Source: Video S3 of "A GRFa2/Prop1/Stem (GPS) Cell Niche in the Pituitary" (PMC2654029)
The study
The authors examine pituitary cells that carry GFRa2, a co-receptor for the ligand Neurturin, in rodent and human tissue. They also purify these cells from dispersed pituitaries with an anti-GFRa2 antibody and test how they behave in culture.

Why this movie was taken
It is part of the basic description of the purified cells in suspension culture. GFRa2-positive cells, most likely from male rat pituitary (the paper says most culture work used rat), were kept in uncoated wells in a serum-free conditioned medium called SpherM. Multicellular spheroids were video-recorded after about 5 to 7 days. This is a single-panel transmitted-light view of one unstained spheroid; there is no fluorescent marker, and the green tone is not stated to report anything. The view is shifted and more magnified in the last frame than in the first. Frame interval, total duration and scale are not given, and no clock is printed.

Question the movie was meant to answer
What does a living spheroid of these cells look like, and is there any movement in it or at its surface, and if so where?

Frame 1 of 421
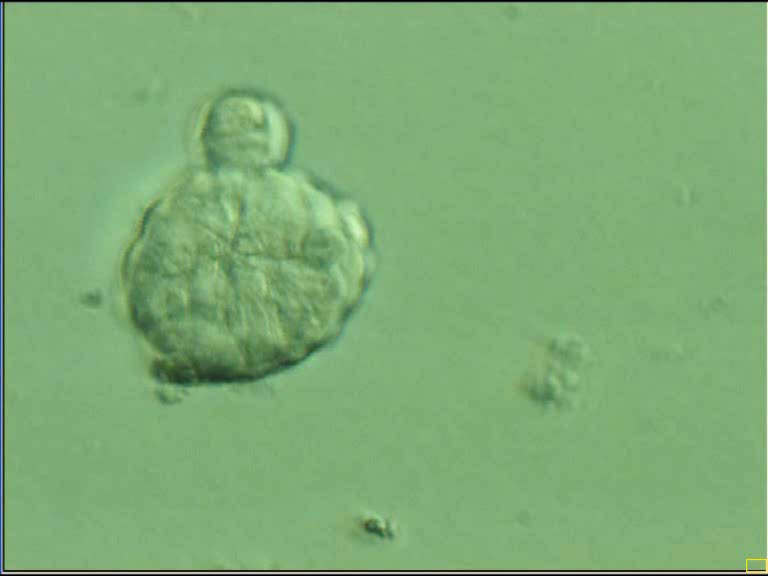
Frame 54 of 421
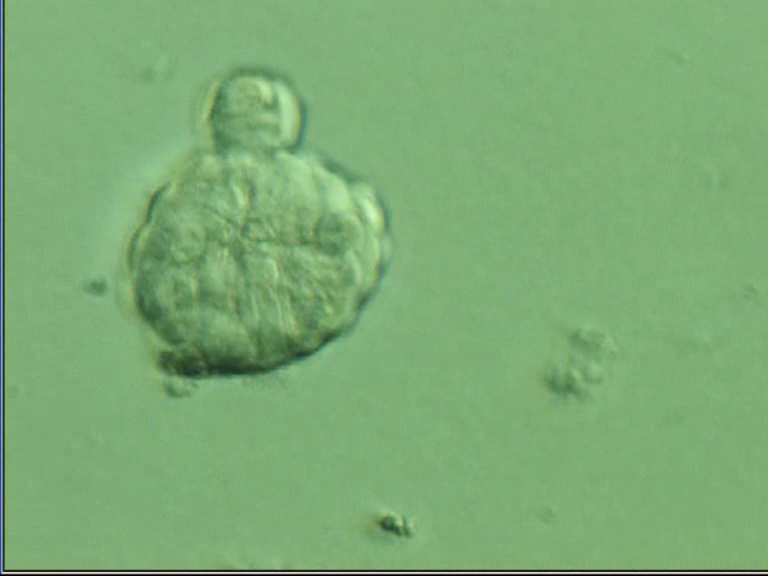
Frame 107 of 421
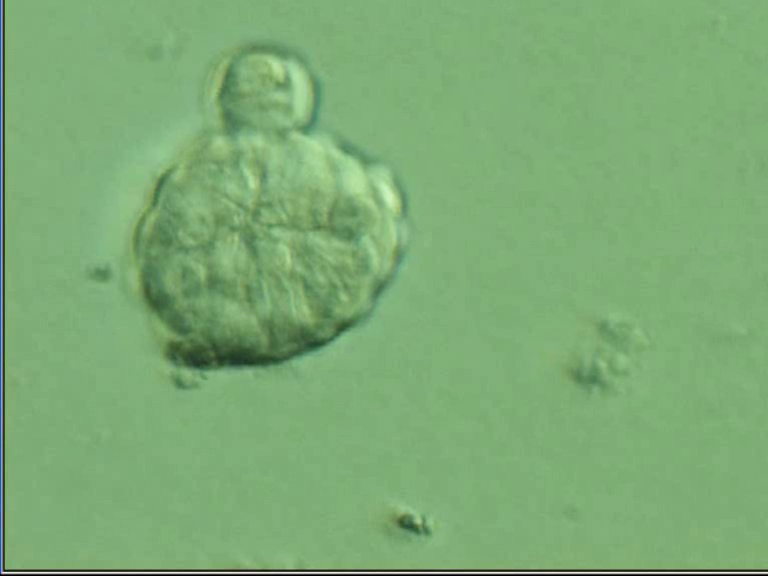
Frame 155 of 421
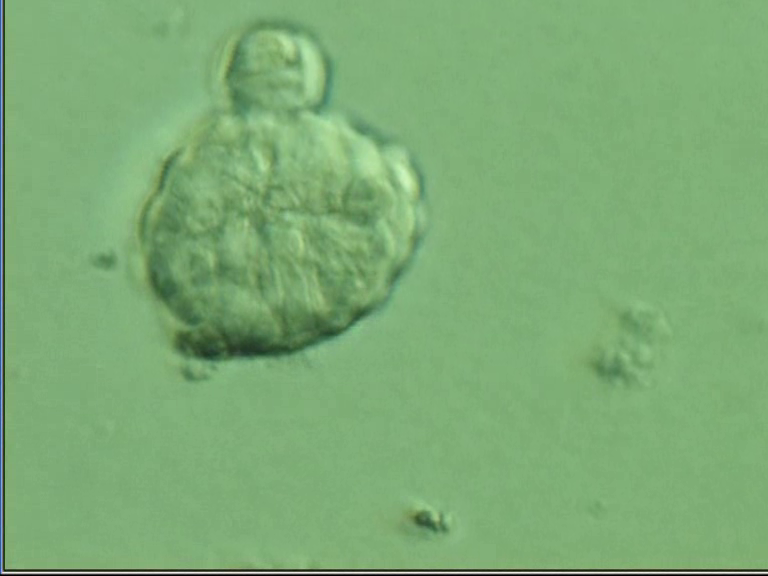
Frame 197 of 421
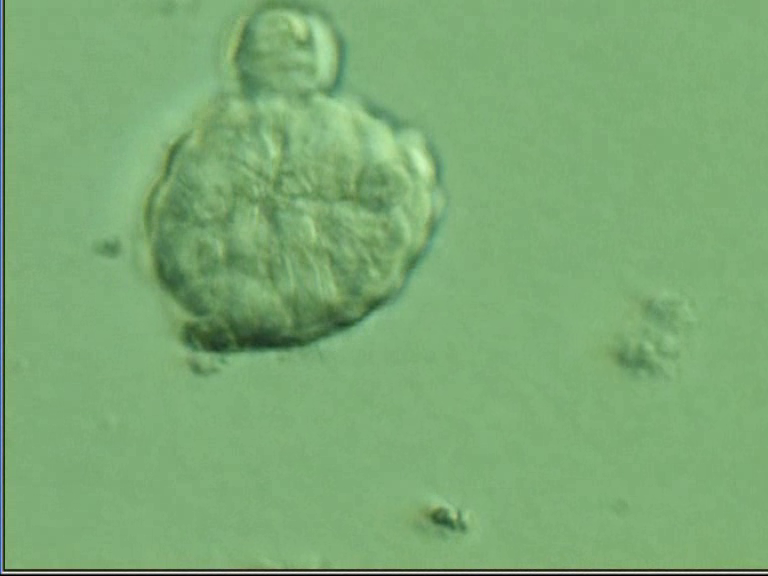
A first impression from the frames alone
A restricted patch of hair-like projections facing the medium keeps changing shape while the cell edge beneath stays still. Frames show fine bristles anchored on the same few outer cells throughout, changing between new images more than the open medium or the fixed fragment. The authors caption the region 'Cilia beating'. Multiciliated cells are known in the lining of the rat pituitary cleft (PMC10218750). Inference: a few purified GFRa2-positive cells kept or rebuilt motile cilia and exposed them outward. The patch is local rather than spread over the surface, which raises the question of whether multiciliated cells are a rare subset of the purified cells or whether only some of them face outward. No stroke can be followed, so the identity of the hairs rests on the caption.

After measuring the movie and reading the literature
Beating hairs at one pole, already reported
One small ball of purified pituitary cells carries one local tuft of moving hairs on its outer surface, which is what the authors themselves describe as beating cilia in one pole.

What cannot be settled comes first: no stroke can be followed, and no ciliary stain, dynein block or fixed control was found. What can be seen is one tuft of hair-like projections on the lower margin of the one spheroid filmed, and it keeps changing. The authors already report exactly this.

The apparent enlargement is not biology. Inverse scale falls linearly with frame number about a nearly fixed point, as an editing zoom would give. Once this is undone, the band just outside the margin changes most at the same angle in three of three segments: 1.39, 1.27 and 1.24 grey levels against medians of 0.69, 0.72 and 0.80. After removal of rigid jitter and brightness change, the patch (1.10-1.25) exceeds medium, smooth right margin, left debris and the darker corner in five of five segments, and the margin directly beneath it in four of five, though that margin has about three times the contrast. Bristles are visible in crops.

Several measurements go the other way. In frames 103-198 the underlying margin, left margin and bottom debris all exceed the patch, and that debris also slightly exceeds it in frames 3-98. The ratio of change to gradient does not pick out the patch, and the automatic outline was incomplete in two segments. 'Still' for the underlying edge is therefore relative.

Motile cilia on one or a few outer cells remain the best explanation, about 85%. The authors' live description supports it, as do about six flickering spots in the attached colony of Video S7. Spheroids in Videos S4-S6 turn or travel, which fits cilia but hides any local patch: zero of three repeat it measurably. Passive flutter is the main rival.

The first reader's inference that a few GFRa2-positive cells kept or rebuilt cilia is untested. The fraction was about 90% pure, clonality is claimed from dilution, and no stain identifying the ciliated cells was found. One focal plane cannot show that the rest of the surface is bare.

In the source, the video is titled 'Spheroid with beating cilia in one pole', and the Figure 4A legend says a bunch of moving cilia is frequently observed in one pole, with arrows on a fringe. Figure S3 describes cilia at the apical pole of colonies. The nearest other paper opened, PMC10218750, shows multiciliate cells lining the rat pituitary cleft. Only the stabilised measurement is added here; the biology is in print.

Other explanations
(a) Passive flutter of microvilli, filopodia or strands: fits bristles and flicker in this movie equally well; less consistent with the authors' live description and S7 spots; about 9%; untested, needs dynein block or fixation. (b) Codec, focus or zoom jitter on a textured edge: tested by stabilisation and shift regression; disfavoured against corner (5 of 5) and adjacent and left margins (4 of 5), but not cleanly against bottom debris (3 of 5); about 5%. (c) Contaminant or trapped debris: patch is anchored and no free motile object was noticed in frames viewed; about 1%. Origin, all untested: a carried-over multiciliated cleft cell (GFRa2-positive or contaminant) versus new ciliogenesis in 5-7 days. The paper's claim of clonal spheroids by dilution leans to new ciliogenesis without proving it. Apparent restriction to one patch may reflect the single focal plane.

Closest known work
PMC2654029 (source, opened): nearest; same observation, place (one pole) and wording (beating cilia). What is left as new: only a stabilised measurement of the patch, not a biological finding. PMC10218750 (opened): rat pituitary tissue; multiciliate cells predominate on the intermediate-lobe side of the cleft, fewer on the anterior side; cites FOXJ1 in S100b-positive multiciliated cells (Nakakura 2017, reference title only, not opened). Same cell type, tissue not culture. PMC5882946 (opened at keywords): CD9 isolation of rat stem/progenitors; returned passages do not mention cilia. PMC10442803 (opened at keywords): pituitary organoid review; 'cilia' matched only ciliary neurotrophic factor. PMC11714201 (abstract only): airway organoids with apical-out polarity and beating cilia.

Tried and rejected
Beat frequency: abandoned (irregular new images, no clock). Zoom or jitter as sole cause: disfavoured, but frames 103-198 are inconclusive and bottom debris is not cleanly separated. Variability/gradient ratio: does not single out the patch because featureless medium scores high. Maps of S4-S6: swamped by body motion. First banding script failed on a library argument. Split-half test of the S7 spots: not run, as the call budget was nearly used.

